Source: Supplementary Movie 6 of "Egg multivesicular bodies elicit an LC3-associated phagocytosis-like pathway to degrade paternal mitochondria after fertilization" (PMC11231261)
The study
The authors ask how the Drosophila egg deals with the mitochondrion of the sperm after fertilization. The sperm enters the egg with its flagellum, about 1.8 mm long, which carries one long mitochondrion beside the axoneme. They image egg vesicles and test genes for Rubicon and other proteins in living early eggs.

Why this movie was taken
Rubicon is part of a PI3-kinase complex that can make the lipid PtdIns(3)P. Live confocal time-lapse of an early fertilized egg, apparently its anterior end. Green: Rubicon, apparently the maternal Rubicon-eGFP transgene. Magenta: PtdIns(3)P, apparently the reporter TagRFPt-2xFYVE. The sperm probably carries no fluorescent marker. Left: Rubicon above, PtdIns(3)P below; right: merge, overlap white. The dashed curve is drawn on and seems to follow the egg edge. Clock 0:00:00 to 0:05:47 (apparently h:min:s), about six time points. Scale bar 5 µm.

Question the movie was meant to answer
Where are Rubicon and PtdIns(3)P in the egg, when is each found at the sperm flagellum, and how do they relate over time?

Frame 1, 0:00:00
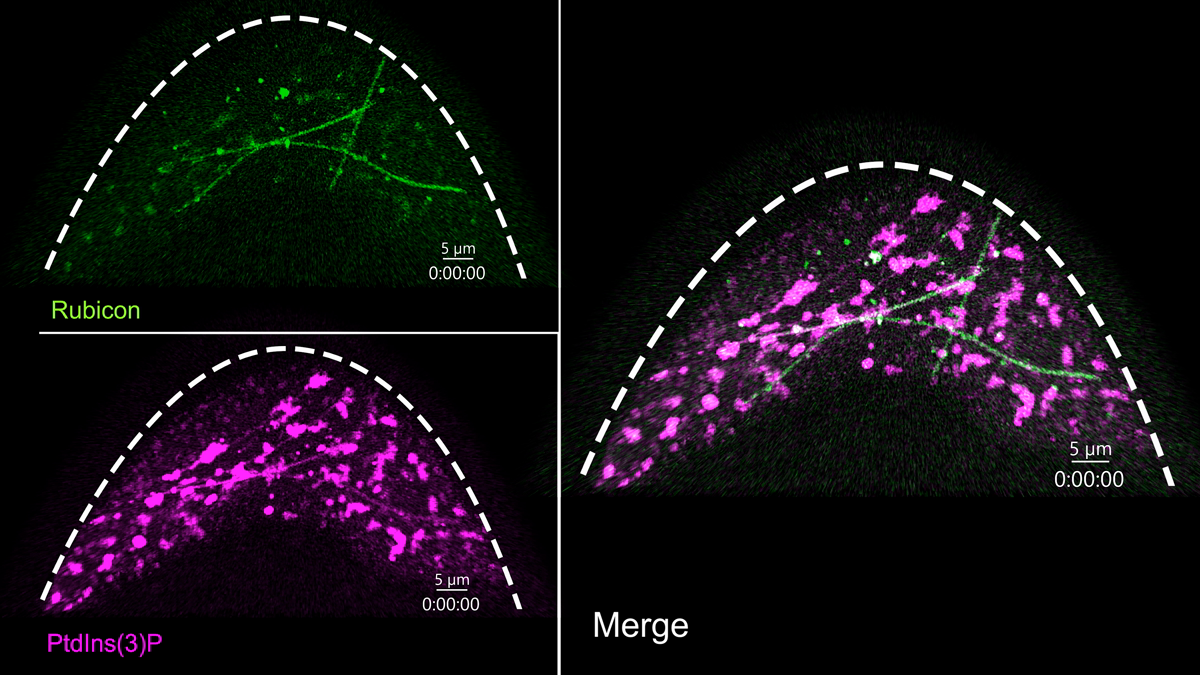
A fertilized Drosophila egg is handling the long sperm tail it has just taken in, and its own maternal proteins are already on that tail. The sperm is probably unlabelled, so the thin, continuous lines crossing beneath the egg surface are most likely stretches of one coiled flagellum, made visible by egg Rubicon coating it; in a companion movie from the study, Rubicon lies along tails whose membrane is labelled. In other cells, Rubicon joins the UVRAG-containing Vps34 kinase complex and directs it to phagosomes during LC3-associated phagocytosis (PMC10227080), where its PtdIns(3)P recruits further effectors. The FYVE reporter shows where that lipid is.

Rubicon and PtdIns(3)P share the tail unevenly. One long stretch carries both strongly, and the stretch curving toward the flank carries a fainter lipid line along its strong Rubicon. The stretch dipping deeper has Rubicon without a lipid line, and the steep one reaching the egg edge has only patchy lipid. Two thin strands nearly parallel to the long stretch do the opposite, with lipid but little Rubicon; they may be further tail. Most PtdIns(3)P lies on large, clustered bodies in the peripheral cytoplasm, probably endosomes or multivesicular bodies of the egg. Few carry more than faint Rubicon, so bright Rubicon is not needed for lipid to be there. Small Rubicon spots are scattered too, some overlapping PtdIns(3)P.

Because shared, Rubicon-only and lipid-only stretches coexist, this moment alone cannot say which comes first.

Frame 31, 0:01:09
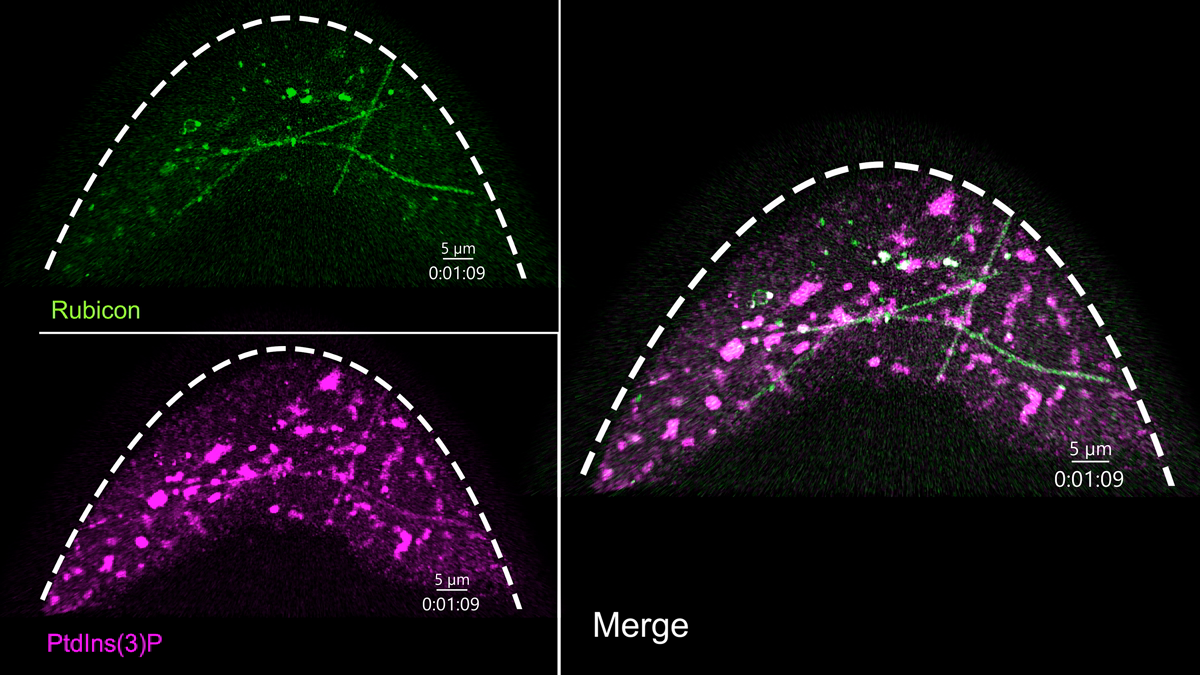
The egg is now adding Rubicon to vesicles that already hold PtdIns(3)P. Near the tip, lipid-rich clusters that were faint for Rubicon gain bright Rubicon-positive bodies, so on these vesicles lipid is present before strong Rubicon. That fits recruitment to an existing lipid-bearing compartment, or fusion with small Rubicon vesicles.

On the flagellum, lipid changes differ between stretches and set no common order. The flank stretch keeps the thin line of both signals it began with, at nearly unchanged strength. The lower part of the steep stretch gains a clearer lipid line on existing Rubicon, which could be local synthesis by Vps34, delivery by PtdIns(3)P vesicles, or the tail moving into focus. The long stretch does the opposite toward the egg edge: its Rubicon stays while lipid fades, although its deeper part remains strongly double-positive. The two parallel lipid strands also fade. Lipid on the tail therefore seems transient and is perhaps turned over by phosphatases.

On the opposite flank, Rubicon has appeared around a roughly 2 µm ring with PtdIns(3)P-positive spots on its rim. Neither signal was evident there before, so the two arrived, or the vesicle drifted into view, within the same minute.

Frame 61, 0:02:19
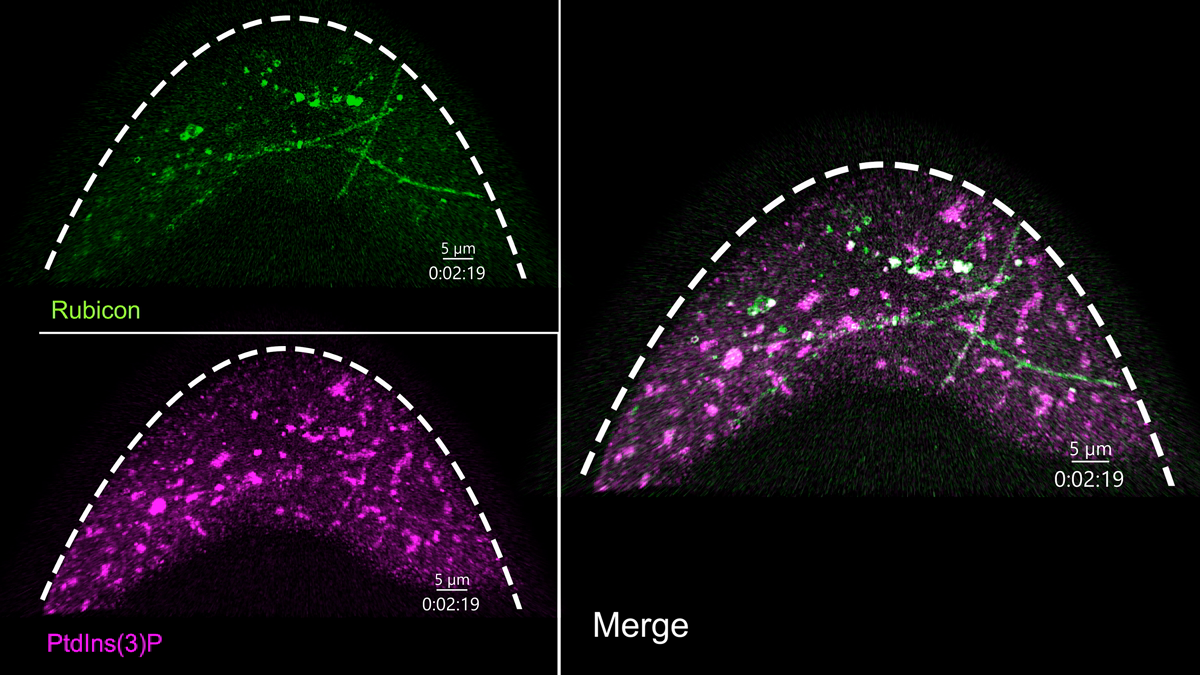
The flagellum is losing PtdIns(3)P while much of its Rubicon stays. On the flank stretch the lipid line has weakened by about half, against only about a tenth for Rubicon. The long stretch also loses lipid, though part of its deeper end still shows a short line; its Rubicon becomes beaded and broken. The lower part of the steep stretch still carries both. Lipid loss is therefore staggered along the tail, consistent with Vps34 output falling below phosphatase removal at different times.

The change is wider than the tail. Since the start, many lipid-rich bodies have shrunk or dimmed, cutting bright FYVE area by more than a third, while the cytoplasmic haze has risen and the total signal is nearly unchanged. Reporter released from membranes as their lipid falls would give this pattern; in cultured cells, blocking Vps34 rapidly releases FYVE probes (PMC8946653). Bleaching fits poorly, but focus drift could contribute. In a companion movie with a labelled paternal mitochondrion, lipid on the tail also fades within minutes while the mitochondrial label stays bright.

Rubicon is meanwhile building up on egg vesicles. The double-positive bodies near the tip are larger and brighter, small Rubicon rings have appeared beside them, and the flank ring is now a lobed cluster with a lipid-rich spot, perhaps several vesicles docking or fusing.

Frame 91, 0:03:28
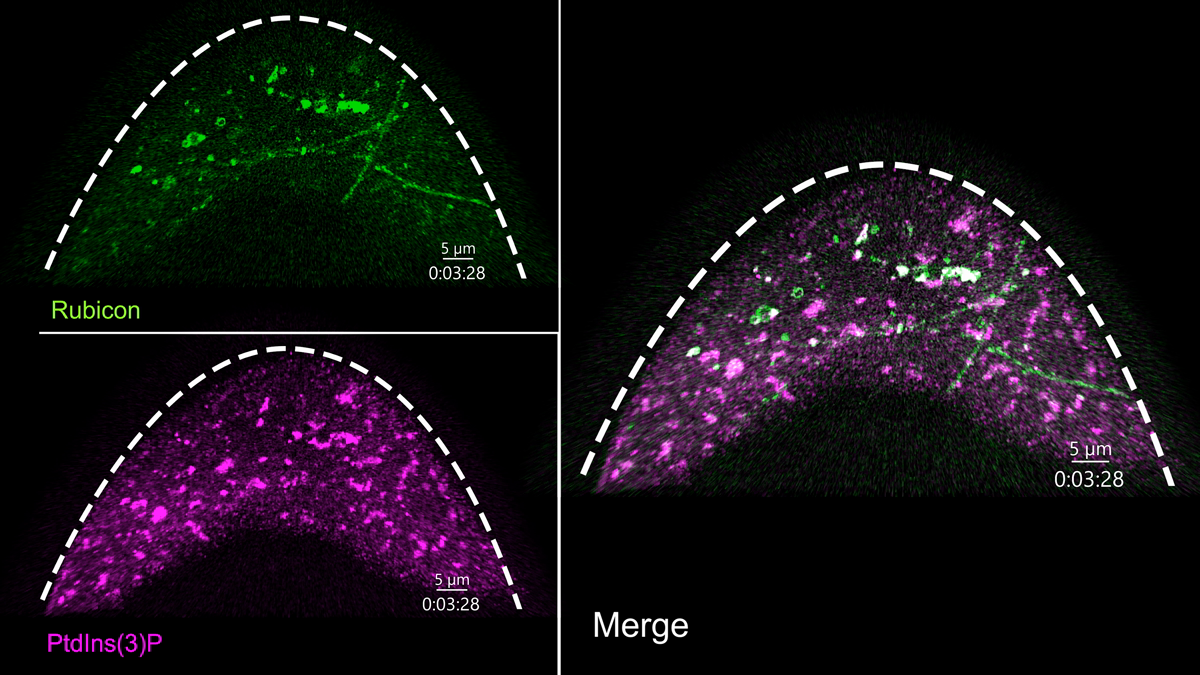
The egg keeps concentrating Rubicon on vesicles, most of all in the lipid-bearing clusters near its tip. There the double-positive bodies have grown into an almost unbroken row, and an elongated one now lies beside it, suggesting that vesicles cluster or fuse. PtdIns(3)P has risen within the strongest part of the row, whereas a Rubicon-poor cluster nearer the edge has dimmed, so Rubicon may help keep Vps34 active there, although arriving lipid-rich vesicles would look the same. Other vesicles carry Rubicon with little PtdIns(3)P: a new hollow ring of about 1.5 µm is nearly pure Rubicon, and the lobed flank cluster still confines its strong lipid to one end. Farther down that flank, a compact double-positive body sits about where a faint small ring was, possibly the same vesicle filling in or collapsing.

On the flagellum, no lost lipid line has returned, and the lower steep stretch has now lost much of its lipid too. Rubicon holds nearly steady on the flank stretch but is fainter and more broken on the long stretch and the part of the steep one nearest the egg edge. Because FYVE still marks egg vesicles brightly, general reporter loss is unlikely to explain the missing lines, but drift out of focus could. Nothing here shows Rubicon moving from tail to vesicles.

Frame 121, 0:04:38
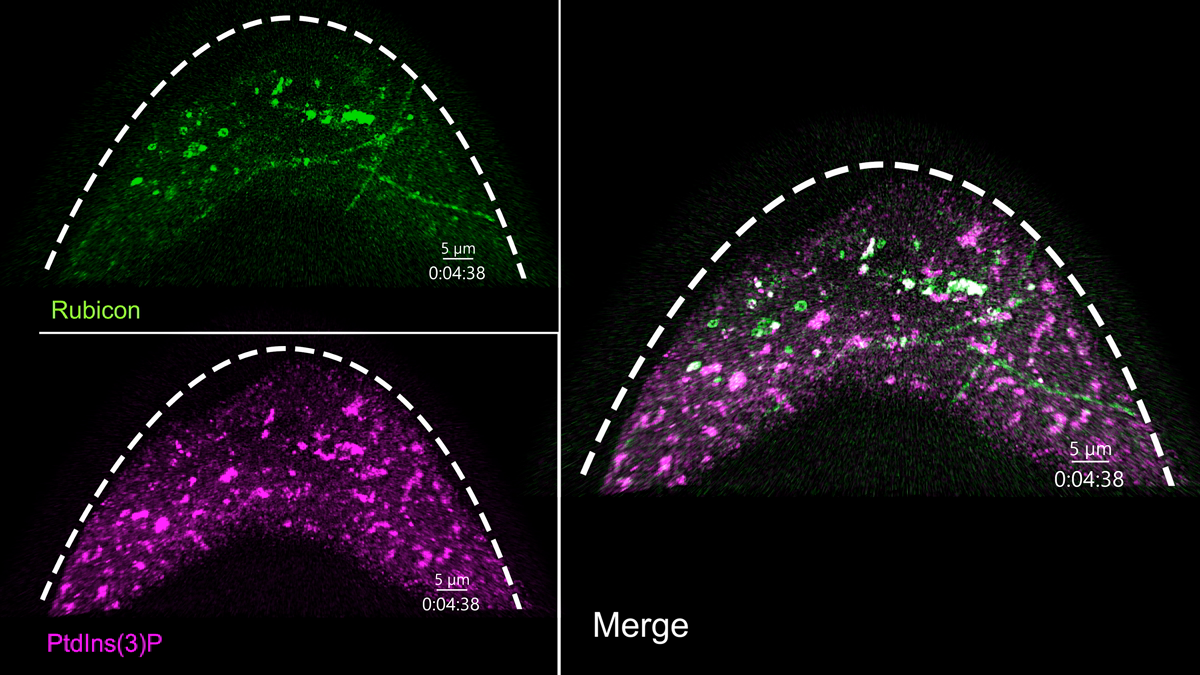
The egg keeps recruiting Rubicon to vesicles of more than one kind. On the flank, a small hollow ring carrying mostly Rubicon has appeared where none was visible, while another new ring beside it also carries PtdIns(3)P. The earlier pure-Rubicon ring persists with little lipid, and the lobed cluster still has its lipid-rich spot at one end. Rubicon can therefore sit on a vesicle for at least a minute without strong FYVE signal. This may be a stage before lipid is made, a separate pool, or Rubicon restraining the kinase: outside LC3-associated phagocytosis it inhibits this Vps34 complex (PMC8624279). Near the tip, part of the double-positive row has become a more solid mass, consistent with tight clustering or fusion. A small Rubicon-rimmed body has also appeared over the long tail stretch, on a cluster that already held PtdIns(3)P.

The flagellum remains mostly Rubicon, its long stretch faint and broken, with no continuous lipid line. Tail and vesicles have shifted together about 2 µm away from the tip, which suggests shared cytoplasmic flow or drift of the egg, not transport between them. The order of Rubicon and lipid at the tail remains unresolved.

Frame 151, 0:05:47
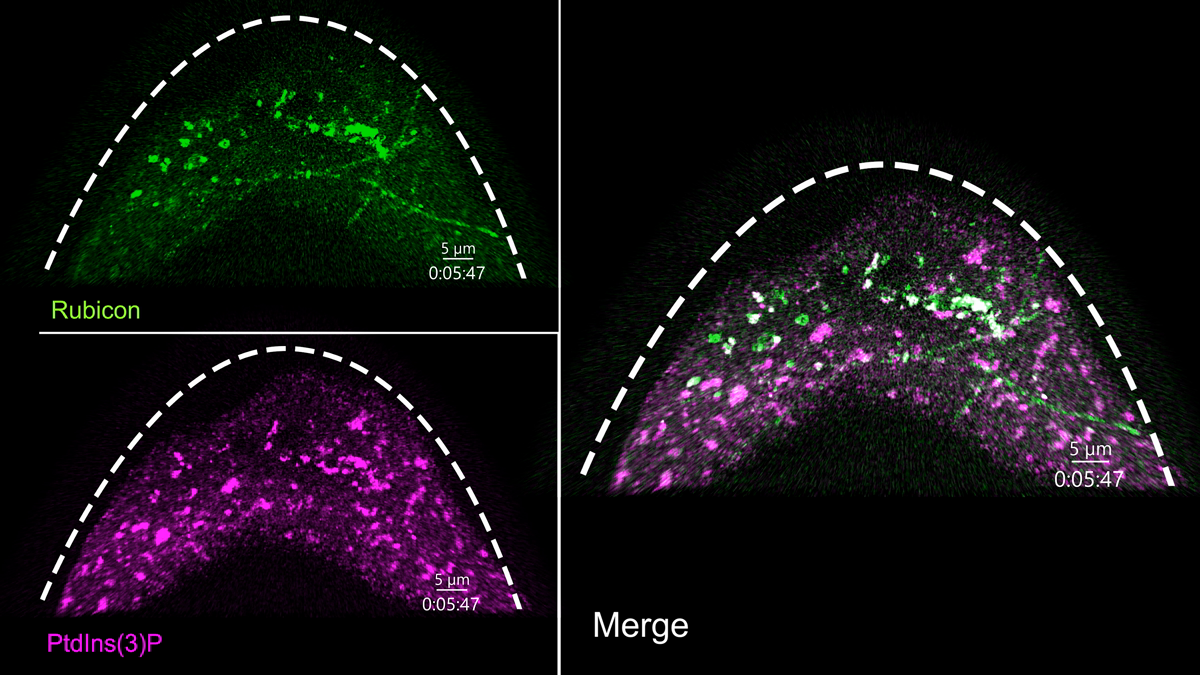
The egg's double-positive vesicles now extend to the sperm tail. The small Rubicon and PtdIns(3)P body over the long stretch has brightened and elongated, joining the row near the tip to that stretch. The cluster it overlies held PtdIns(3)P from the start and has become strongly Rubicon-positive only recently, so here too lipid precedes strong Rubicon on vesicles. Vesicles are probably docking or fusing there, though overlap in depth could mimic contact, and nothing shows the tail being engulfed.

On the opposite flank, hollow vesicles are filling in or collapsing. The small Rubicon ring is now more solid yet still poor in lipid, while its double-positive neighbour has become compact. The first pure-Rubicon ring, now with a narrower centre, is still poor in lipid after more than two minutes, so Rubicon does not guarantee strong FYVE signal.

The tail keeps its Rubicon, most clearly on the flank stretch, at about two-thirds of its starting strength, while the lipid line there is no longer detectable. Scattered lipid spots remain, and the steep stretch is more broken. Tail and vesicles again shift together, by about 2 µm, away from the tip. Overall, both signals coincide most durably on egg vesicles. Lipid on the tail is brief and patchy, and which signal reached the tail first remains unsettled.

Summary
The fertilized egg places its own Rubicon on what is probably the coiled sperm tail, briefly shows PtdIns(3)P there, and then concentrates Rubicon on vesicles that already hold this lipid. Rubicon is thought to support Vps34, which makes PtdIns(3)P. At 0:00:00, lipid lies strongly on the long tail stretch and faintly on the flank stretch, is patchy on the steep one and shows no line on the deep-dipping one; two strands carry lipid with little Rubicon. The flank line is unchanged at 0:01:09, halved by 0:02:19 and undetectable by 0:05:47, when about two-thirds of its Rubicon remains. The lower steep stretch gains lipid at 0:01:09 and loses much of it by 0:03:28.

Across the egg, bright PtdIns(3)P bodies shrink by more than a third by 0:02:19 while the cytoplasmic haze rises. Rubicon meanwhile accumulates on lipid-rich clusters near the tip, which become a row by 0:03:28 and reach the long stretch by 0:05:47. On the opposite flank, Rubicon-rich rings appear and some become compact. Tail and vesicles drift together about 6 µm away from the tip, mostly after 0:02:19, so focus may explain some of the tail's dimming.

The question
The movie answers this partly. Location is clear: Rubicon lies on the tail and on a growing subset of egg vesicles, whereas PtdIns(3)P is widespread on vesicles, many with little Rubicon, and transient on the tail. The share of bright lipid area overlapping bright Rubicon rises from about 13% to 32%.

Timing differs by place. On the tail, Rubicon outlasts the lipid line. A companion movie with a labelled paternal mitochondrion shows a similar lipid loss within about five minutes while that label stays bright, so focus alone is an unlikely explanation. Which signal reached the tail first is not shown, because both precede the movie and Rubicon-only and lipid-only stretches coexist at 0:00:00. On the clusters near the tip and over the long stretch, lipid precedes strong Rubicon. Some flank rings show Rubicon with little lipid. Rubicon-dependent lipid synthesis, tail engulfment and mitochondrial destruction are not shown.

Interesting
First, Rubicon fills clusters already positive for PtdIns(3)P, including one lying over the tail from the start. Rubicon may be recruited to mature endosomes or multivesicular bodies, or brought by fusion with small Rubicon vesicles. Confidence is moderate for the order, low for its cause. Label the paternal mitochondrion and multivesicular bodies, image in fast 3D, and use correlative electron microscopy to test for contact.

Second, the tail and some vesicle rings keep Rubicon while poor in lipid. Rubicon may be inactive there, lipid may be consumed, FYVE may have poor access, or Rubicon may restrain Vps34, as it does outside LC3-associated phagocytosis (PMC8624279). Confidence is moderate for the pattern, low for the cause. Co-image Vps34, UVRAG and Atg8a, try a second lipid probe, deplete Rubicon, and inhibit Vps34.

Third, the signal-rich cytoplasm recedes from the drawn edge near the tip by 0:04:38 and 0:05:47, as tail and vesicles move the same way. This could be cortical contraction or cytoplasmic flow carrying the tail, but egg or focus drift is equally plausible. Confidence in the cause is low. Label the plasma membrane and yolk, image in 3D, and inhibit myosin.

